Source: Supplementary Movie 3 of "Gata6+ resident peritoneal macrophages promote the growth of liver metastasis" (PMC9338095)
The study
The authors seed tumor cells in the mouse liver by injecting them into the spleen, which is then removed. They use intravital imaging, macrophage depletion and antibody treatments to ask whether Gata6+ large peritoneal macrophages (GLPMs), which live free in the peritoneal cavity, have a role in the metastases.

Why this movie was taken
It is part of the description of how GLPMs behave around tumor cells in the living liver. The mouse is anaesthetised, its liver is exteriorised and imaged by spinning disc confocal microscopy. Green: GLPM, most likely labelled by PKH26 dye injected into the peritoneum before the tumor cells; the dye is stored in vesicles inside the cell. Red: tumor, CT26 colorectal cancer cells expressing the fluorescent protein iRFP. Single panel with a color key at left. The printed clock (h:min:s) runs from 0 to about 1 h 49 min; the frame interval is not stated. Scale bar 15 µm.

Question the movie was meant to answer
How does a GLPM behave over time near tumor cells and tumor-derived material in the liver?

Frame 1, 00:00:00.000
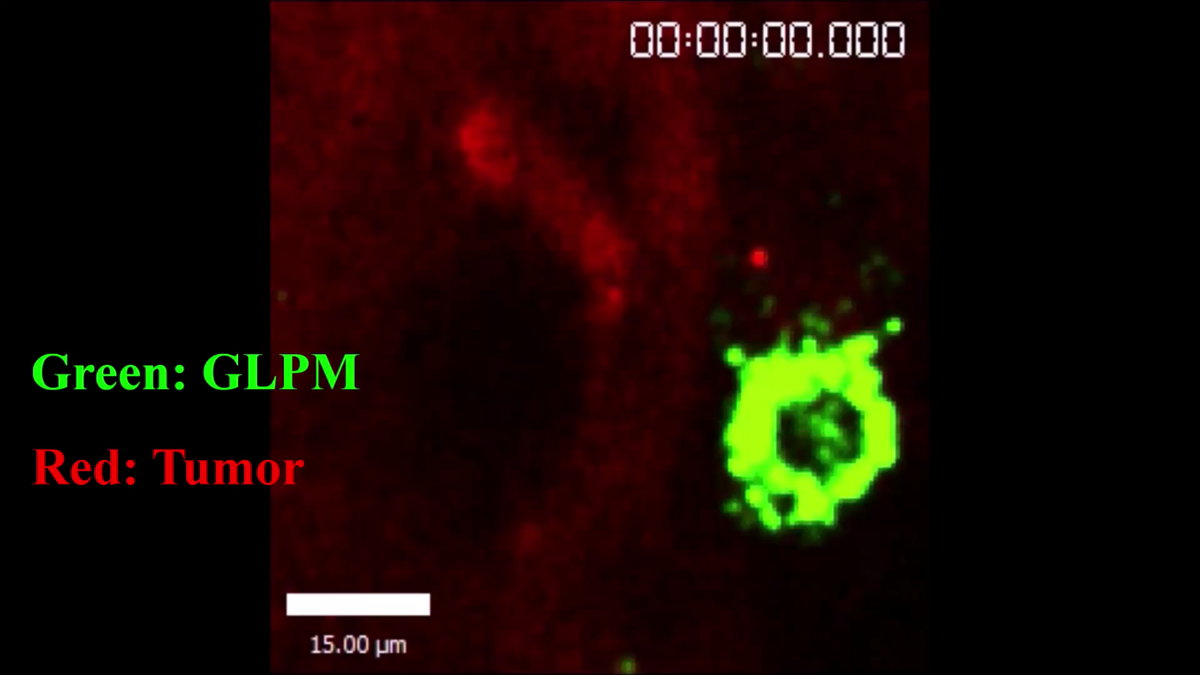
GLPMs are resident macrophages that float in the peritoneal fluid, clearing debris and sensing damage. How far they enter an injured liver is disputed: rapid invasion just beneath the capsule has been reported (summarised in PMC8674319), whereas genetic fate mapping found them gathering on the surface without entering the parenchyma (PMC8129080). Here CT26 cells that reached the liver through the portal circulation supply the tumor material, and the movie asks whether a GLPM near it searches, makes contact, engulfs it or ignores it.

One GLPM is present, probably at or near the liver surface. It is about 18-20 µm across, with PKH26 packed through its cytoplasm around a 9 µm dye-poor centre, most likely the nucleus, with a few vesicles lying over or under it. A small dye-free hollow near one edge could be a vacuole or a gap between folds. Short knobs and faint puncta fringe the cell, mostly on the side facing a compact iRFP-positive particle, suggesting ruffles or thin processes, although shed dye vesicles would look similar. That particle, about 2 µm wide and some 9 µm from the cell body, is too small for a whole tumor cell and is probably a fragment. The dimmer iRFP-channel patches farther away may be out-of-focus tumor cells or liver autofluorescence. No uptake can be inferred yet: the channel overlap within the GLPM is uniform wherever the dye is bright, as dye bleed-through would be.

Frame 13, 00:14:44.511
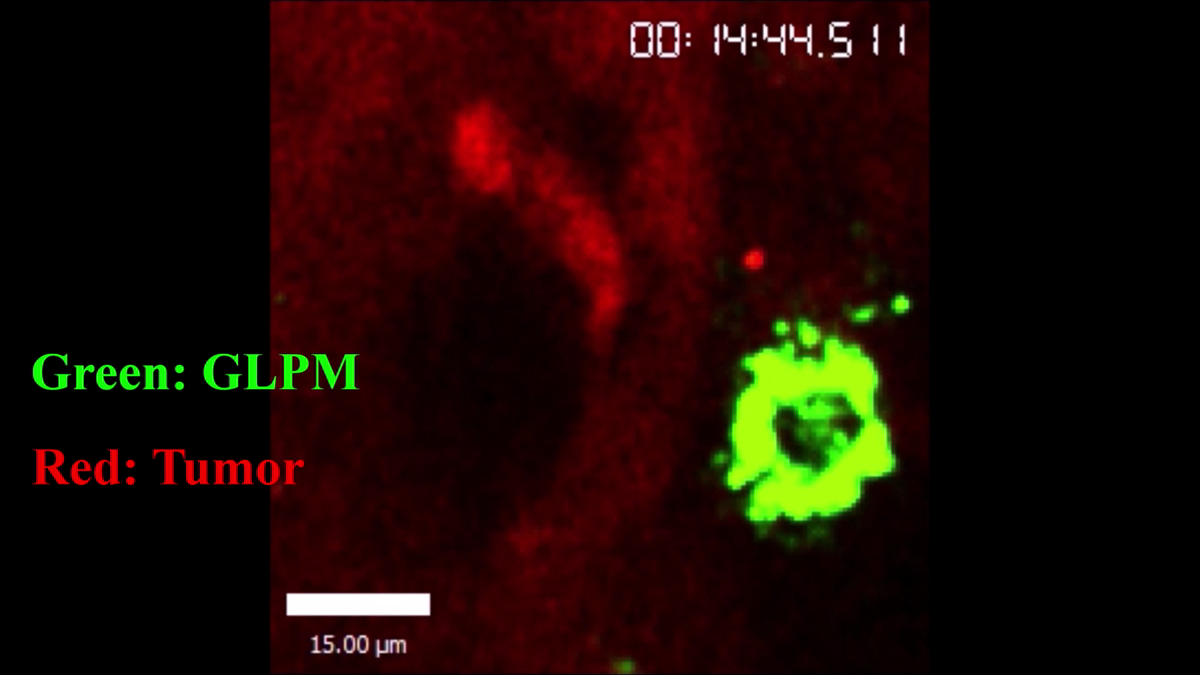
The GLPM is remodelling its edge without migrating. Its dye-poor centre and the iRFP-positive particle keep nearly the same relative position, so after almost 15 minutes the cell is probably anchored and sampling its surroundings. On the far margin, the small hollow opens to the outside within about 3 minutes, re-forms as a small ring at about 10, and is then replaced by a cleft that cuts into the cytoplasm, so the hollow was more likely a gap between moving folds than a vacuole.

On the particle-facing side, knobs reshape while a bright PKH26 punctum moves about 2.5 µm outward as the nearby cell corner draws back. With dimmer dye now lying behind it, the punctum may be a vesicle in a thin process whose membrane is too faint to see, or a vesicle left outside. It is not heading for the particle, which stays about 9 µm from the main body and uncontacted.

The distant curved iRFP band, already in place at the start, is about a third brighter. A fainter stripe beside it has brightened as much, so a focus or general signal change explains this at least as well as tumor material moving along a sinusoid.

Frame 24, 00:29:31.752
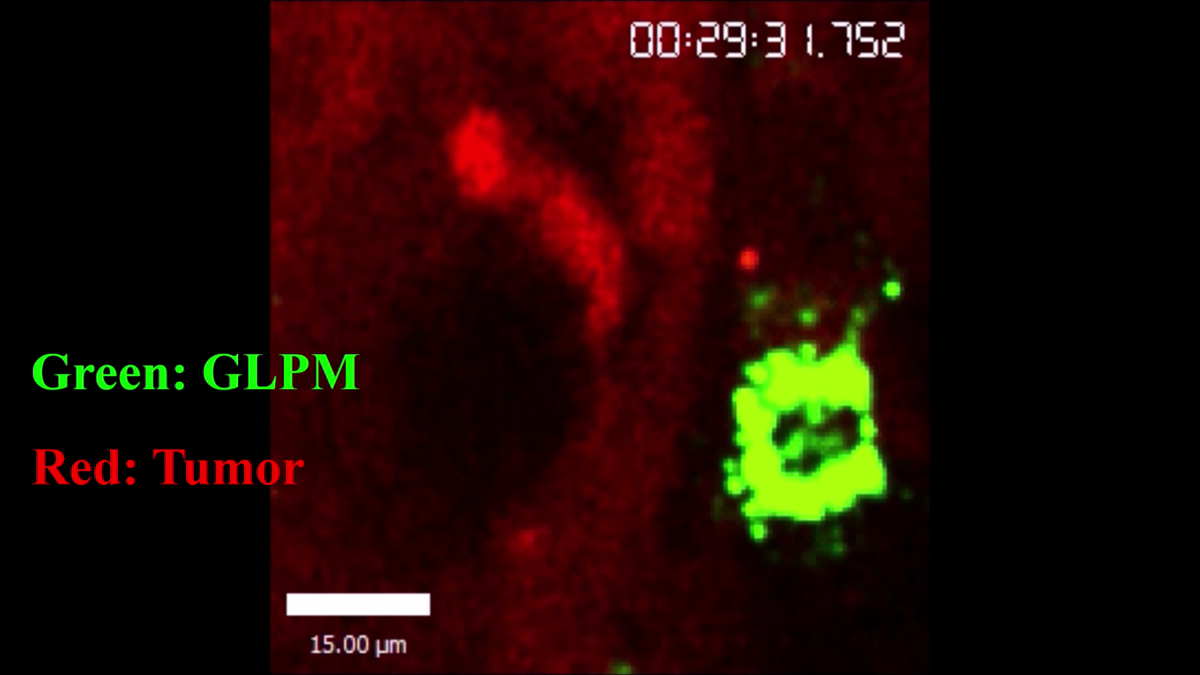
The GLPM stays anchored but is probably extending a thin, vesicle-poor veil or several processes toward the tumor particle. From about 20 minutes, faint PKH26 patches build up in the gap and persist, the nearest reaching about 4 µm from the particle, while the densely stained body does not advance. Because PKH26 here marks vesicles, a membrane sheet carrying few of them would look this dim; material just out of focus or shed dye could look similar.

The outlying punctum holds its distance at first, then shifts another 1.5 µm or so outward after about 22 minutes. By the end, a beaded line of dye rises from the nearby cell corner toward it, which favours a vesicle in a process over a shed one. On the opposite side the cleft closes, leaving small knobs, as expected of turning-over folds.

The iRFP-positive particle remains outside, with no visible contact or capture. The curved iRFP band holds its position and shape, consistent with tumor material lodged there.

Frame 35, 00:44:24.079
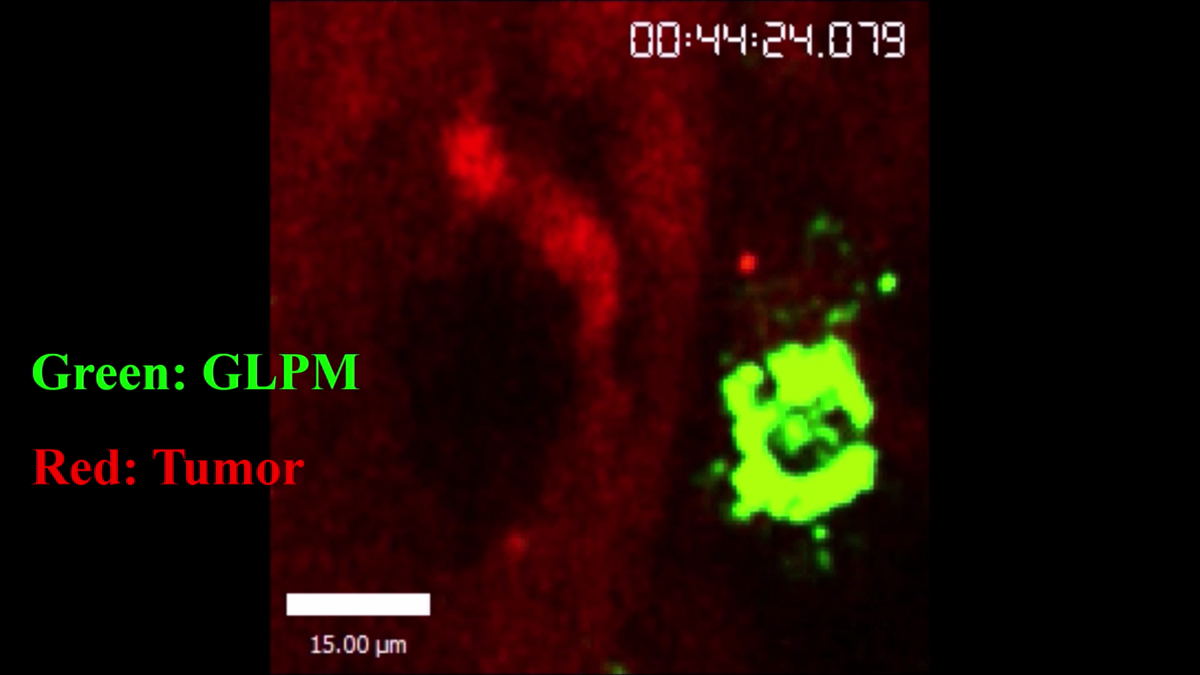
The anchored GLPM is probably redistributing thin processes and folds rather than advancing on the tumor particle. PKH26 in the gap peaks at about 32 minutes, falls to about a quarter of that by 40 and only partly recovers, so any veil there is unstable. Meanwhile, dim dye builds up about 12 µm beyond the cell body, some 4 µm farther out than the particle and 7-8 µm to its side. From about 34 minutes an arc of faint puncta runs from there toward the outlying punctum, as expected along the margin of one broad, vesicle-poor process; out-of-focus material or shed dye remains possible. The beaded line breaks up, while the outlying punctum stays put.

At the cell corner nearest the particle, a knob separates from the body around a dye-poor notch, which becomes a hook by about 42 minutes. A curling ruffle or cup would look like this, but so would vesicles moving out of that cytoplasm. The notch holds no visible iRFP, and the particle remains outside, so there is still no evidence of capture. On the flank below the outlying punctum, the dye ring opens at about 32 minutes, closes by 35 and is thin again at 44, so vesicles shift there too. The iRFP band stays in place.

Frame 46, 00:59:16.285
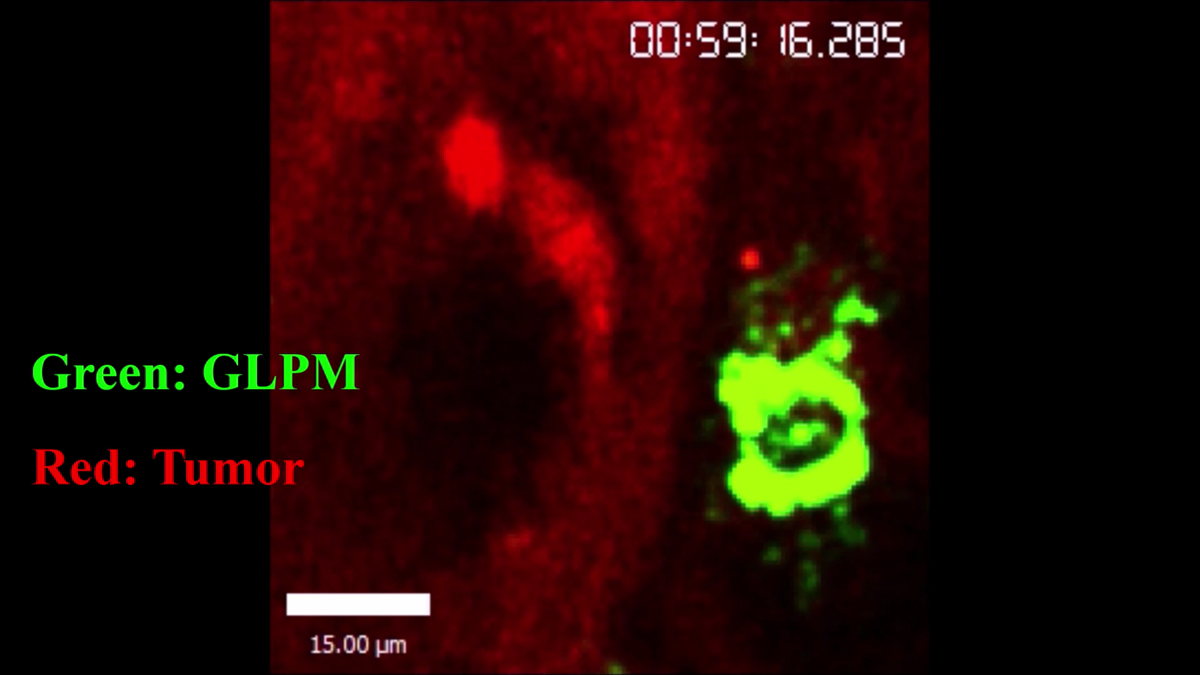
The GLPM is pulling back one of its outer processes while sending vesicles into the space facing the tumor particle; the cell itself stays anchored. The outlying PKH26 punctum creeps inward by little more than 1 µm until about 49 minutes, but by about 52 minutes it lies some 3 µm closer to the cell, at the end of a dye-filled streak. It then thickens into a lump almost joined to a knob on the body. This retreat along the earlier beaded path strengthens the case for a vesicle in a cell process, although re-collection of shed dye remains possible.

The hook-shaped notch fills by about 47 minutes without iRFP inside, so it was probably a transient fold. Dye in the gap doubles by the same time and persists. From about 52 minutes a faint oblique line of it takes shape, by 59 minutes running from just below the particle toward the distant dim patch and passing about 3 µm from the particle. A line this continuous probably marks the edge of a thin veil or process. The particle stays put and uncaptured.

Behind the cell, sparse puncta lengthen into a dim fan that narrows to a point about 7 µm from the body, perhaps a rear process or shed dye. The distant iRFP band recovers from a brief dimming at 44 minutes, which a small focus change would explain.

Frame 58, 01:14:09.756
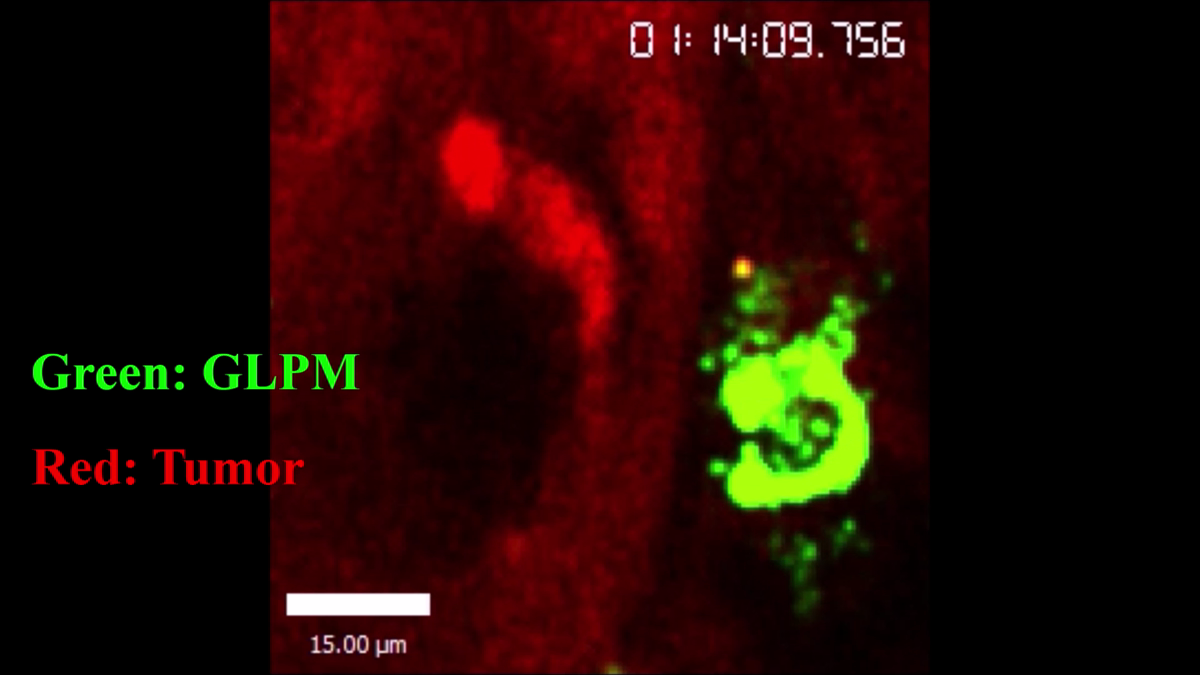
The GLPM has probably made its first contact with the tumor particle, using a thin process while its main body stays about 9 µm away. From about 1:06, PKH26 patches in the gap gather into a streak that points at the particle. By about 1:11, dye signal begins to overlap the iRFP, and it is clear at 1:14. The particle showed no such overlap for an hour, so iRFP bleed-through is an unlikely cause. A vesicle at the process tip, a small phagocytic cup or dyed membrane transferred to the particle would all fit, as would a vesicle passing above or below it. The particle has shifted only about 1 µm, so retrieval is not shown.

Meanwhile, the retracting outer process fuses with the body by about 1:04 and shortens. Vesicles then gather into a dense lump at the particle-facing corner, and the dye ring opens on the adjacent side. This suggests internal cytoplasmic reorganisation, and makes it less certain that the whole dye-poor centre is nucleus.

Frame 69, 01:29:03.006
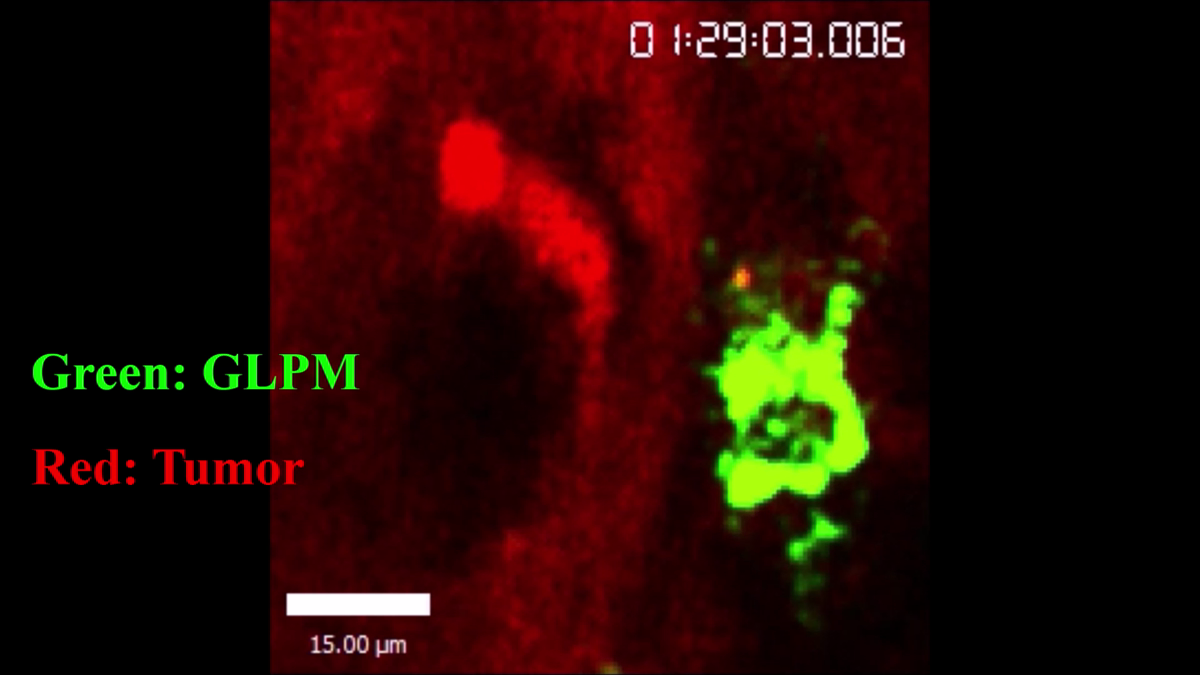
The GLPM is keeping contact with the tumor particle and moving vesicle-rich cytoplasm toward it, but has not brought it in. PKH26 overlaps the particle throughout these 15 minutes, so a vesicle merely passing above or below is less likely. A bright dye patch abuts the particle at about 1:21, then the dye there weakens, suggesting a process that stays in contact while its vesicles come and go. A lacy, dye-lined front has meanwhile halved the gap to about 5 µm, probably from ruffles pushed out by actin. The particle is at most 1 µm closer, near its usual jitter, so the cell is approaching it more than pulling it.

At the opposite corner, the process regrows: separate vesicle clusters lie along it at 1:19–1:21, a continuous spike forms by 1:24–1:26, then it shortens and thickens. The open dye ring closes again, favouring shifting vesicles over lasting polarisation. Behind the cell, puncta merge into a brighter lump, either a trailing process or shed material. The iRFP band stays lodged.

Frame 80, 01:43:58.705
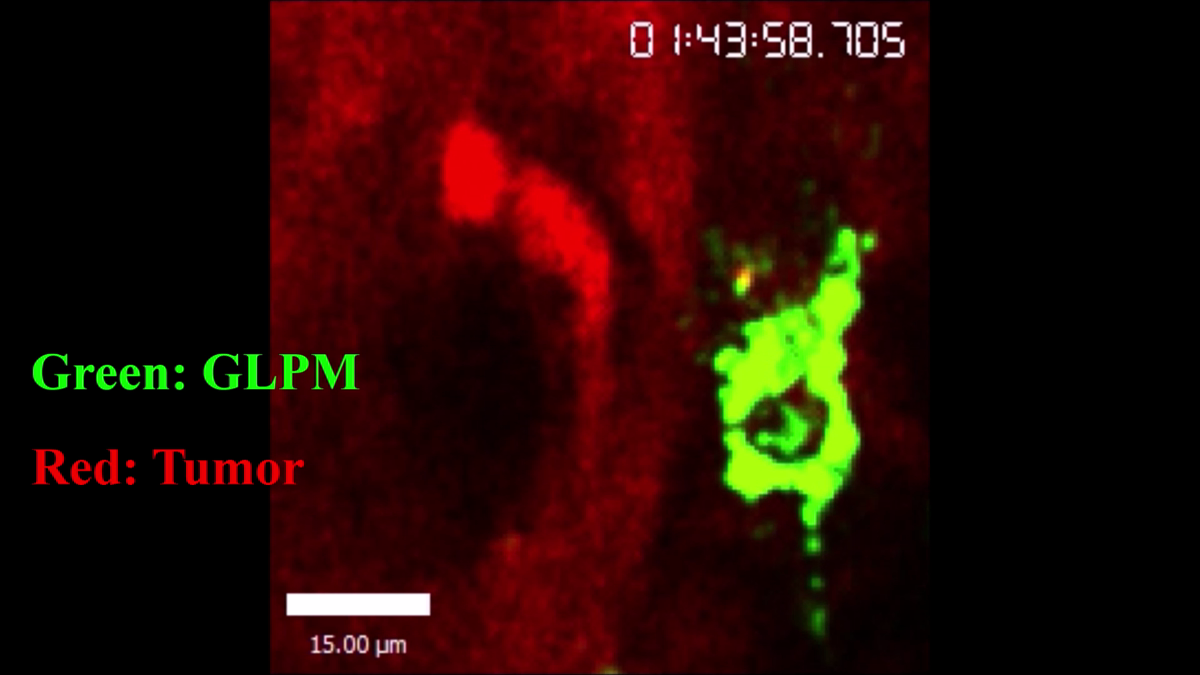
The GLPM is strengthening its contact with the tumor particle and spreading past it while elongating along another axis, so it is not simply reeling the particle in. PKH26 on the particle rises from its low at 1:29 to a high level by about 1:39. Vesicles delivered to the contact, a small cup around the particle, or dyed membrane left on it could all explain this. From about 1:31, dim dye puncta also appear on the particle's far side, where none lay for most of the movie, and they persist, so a thin process or veil probably now extends beside or beyond it. The particle ends the interval about where it began, and the densely stained front stops some 4-5 µm short as its lacy edge fills in, so internalisation remains unproven.

The outer process gains about 6 µm over the interval, most steadily after 1:36, and passes some 10 µm to one side of the particle as a thick, vesicle-filled arm, probably driven by actin. At the rear, the lump joins the body, separates, then rejoins by 1:44 as a tapering tail whose beads reach about 13 µm behind the body. That repeated connection favours a trailing process over shed material. The nuclear region stays in place, so the cell is stretching without yet migrating.

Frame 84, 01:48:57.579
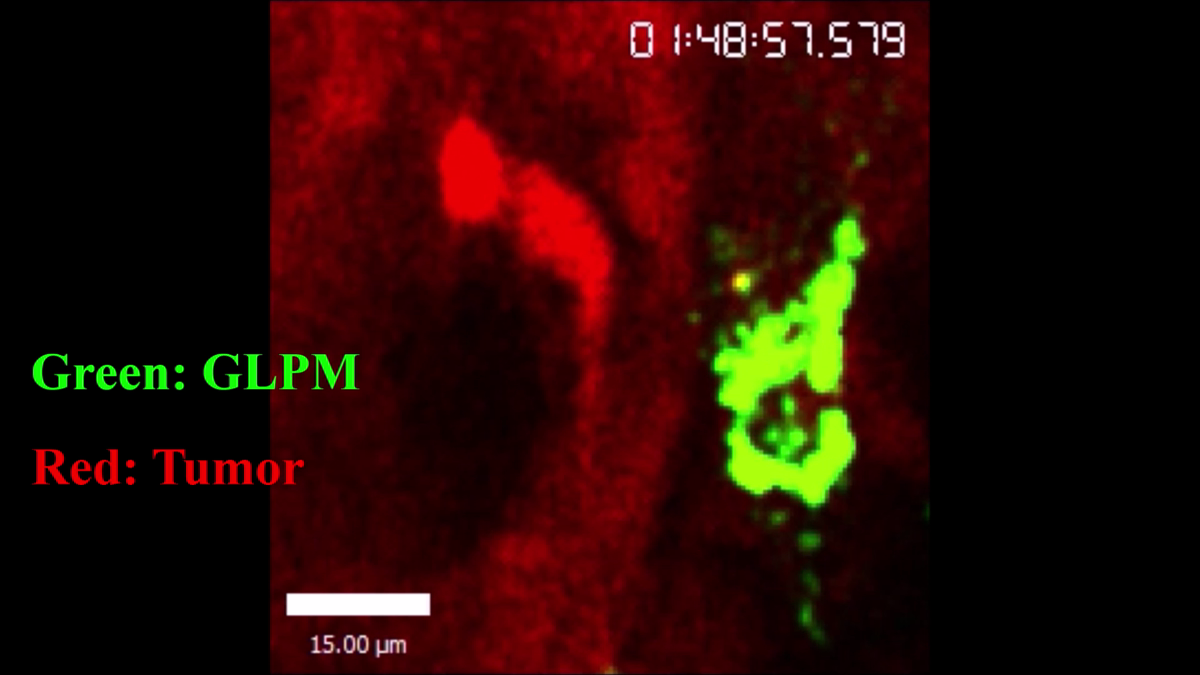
The GLPM is holding its contact with the tumor particle and still shifting vesicles within an anchored body. PKH26 on the particle dipped at 1:44, is bright again by 1:46 and covers most of it at 1:49. That coverage is no greater than at 1:17 or 1:41, so vesicles coming and going at the contact fit better than a cup steadily closing. The particle is only about 2 µm wide, so a vesicle lying against it is also possible. It has not moved toward the cell body, the lacy front still stops about 4 µm short, and dim dye remains on the particle's far side.

The dye ring thins on the arm side by 1:46 and then opens by about 2 µm, much as the same flank did at about 32 minutes, so vesicles probably redistribute there without the cell being cut. The arm's tip narrows and gains about 1 µm. At the rear, the taper pulls back and detaches from the bead line, which stays in place; this could be a retraction fibre or deposited vesicles, and weakens the case for a continuous trailing process.

Over the whole movie, the cell kept remodelling its edge and probably made lasting contact; engulfment is plausible but not proven.

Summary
GLPMs are peritoneal scavengers. Whether they enter an injured liver or only gather on its surface is disputed (PMC8674319, PMC8129080). Here one PKH26-labelled GLPM stays beside an iRFP-positive particle about 2 µm wide, probably a tumor fragment. For the first hour it remodels its edge. Dim dye enters the gap from about 17-20 minutes, fades between 34 and 40 and returns by 47, and an outlying vesicle is drawn back from about 49 minutes, as expected of processes that extend and retract. By 59 minutes a faint oblique line of dye, perhaps a veil's edge, passes about 3 µm from the particle. From about 1:11 dye overlaps the particle, probably marking contact by a thin process, and this lasts to the end while rising and falling. A lacy front halves the gap by 1:29 but stops about 4 µm short, while from 1:31 dim dye also lies on the particle's far side. After 1:36 the cell steadily lengthens a thick arm past the particle while its dye-poor, probably nuclear, region moves only about 3 µm over the whole movie. The distant iRFP band, possibly tumor material lodged in a sinusoid, keeps its place; it brightens, but so does the nearby liver.

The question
The movie answers it partly. This GLPM stays near the tumor material, sends thin processes into the space around a fragment, then makes prolonged contact without migrating as a whole. The authors describe this as uptake of a tumor particle. The fragment is essentially free of dye for the first hour, fully overlapped at 1:17, only partly at 1:29 and mostly again from 1:39. That fluctuation, with dye appearing beyond the fragment, fits a vesicle-bearing process or veil around it, possibly with a small phagocytic cup. It does not show engulfment: the fragment remains outside the densely stained body, and a view without depth cannot exclude a vesicle lying against it. No dyed process reaches the larger iRFP band. One cell, without a control, cannot show tumor-directed behaviour or any effect on metastasis.

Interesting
First, contact may come with a weak pull. Between 0:59 and 1:29 the fragment shifts about 2 µm toward the cell, while the iRFP band moves about 0.5 µm, so tissue drift may not explain all of it; there is little further net approach afterwards. Confidence is low. Drift-corrected 3D tracking with a membrane label, with and without actin inhibition, would test this.

Second, the longest arm passes beside the fragment instead of ending on it, so contact and elongation may be separately controlled, or the arm may follow a tissue surface or another cue. The arm is clear at 1:49; its cause is a guess. Labelling actin, mesothelium and matrix, and comparing tumor-free liver, would help.

Third, the rear bead line stays when the taper pulls back (1:44-1:49). It could be a retraction fibre, perhaps bearing migrasome-like vesicles, or shed dye, since PKH26 can form non-specific particles (PMC12087298). Confidence is low to moderate. A genetic membrane reporter with TSPAN4 labelling, or correlative electron microscopy, would distinguish them.

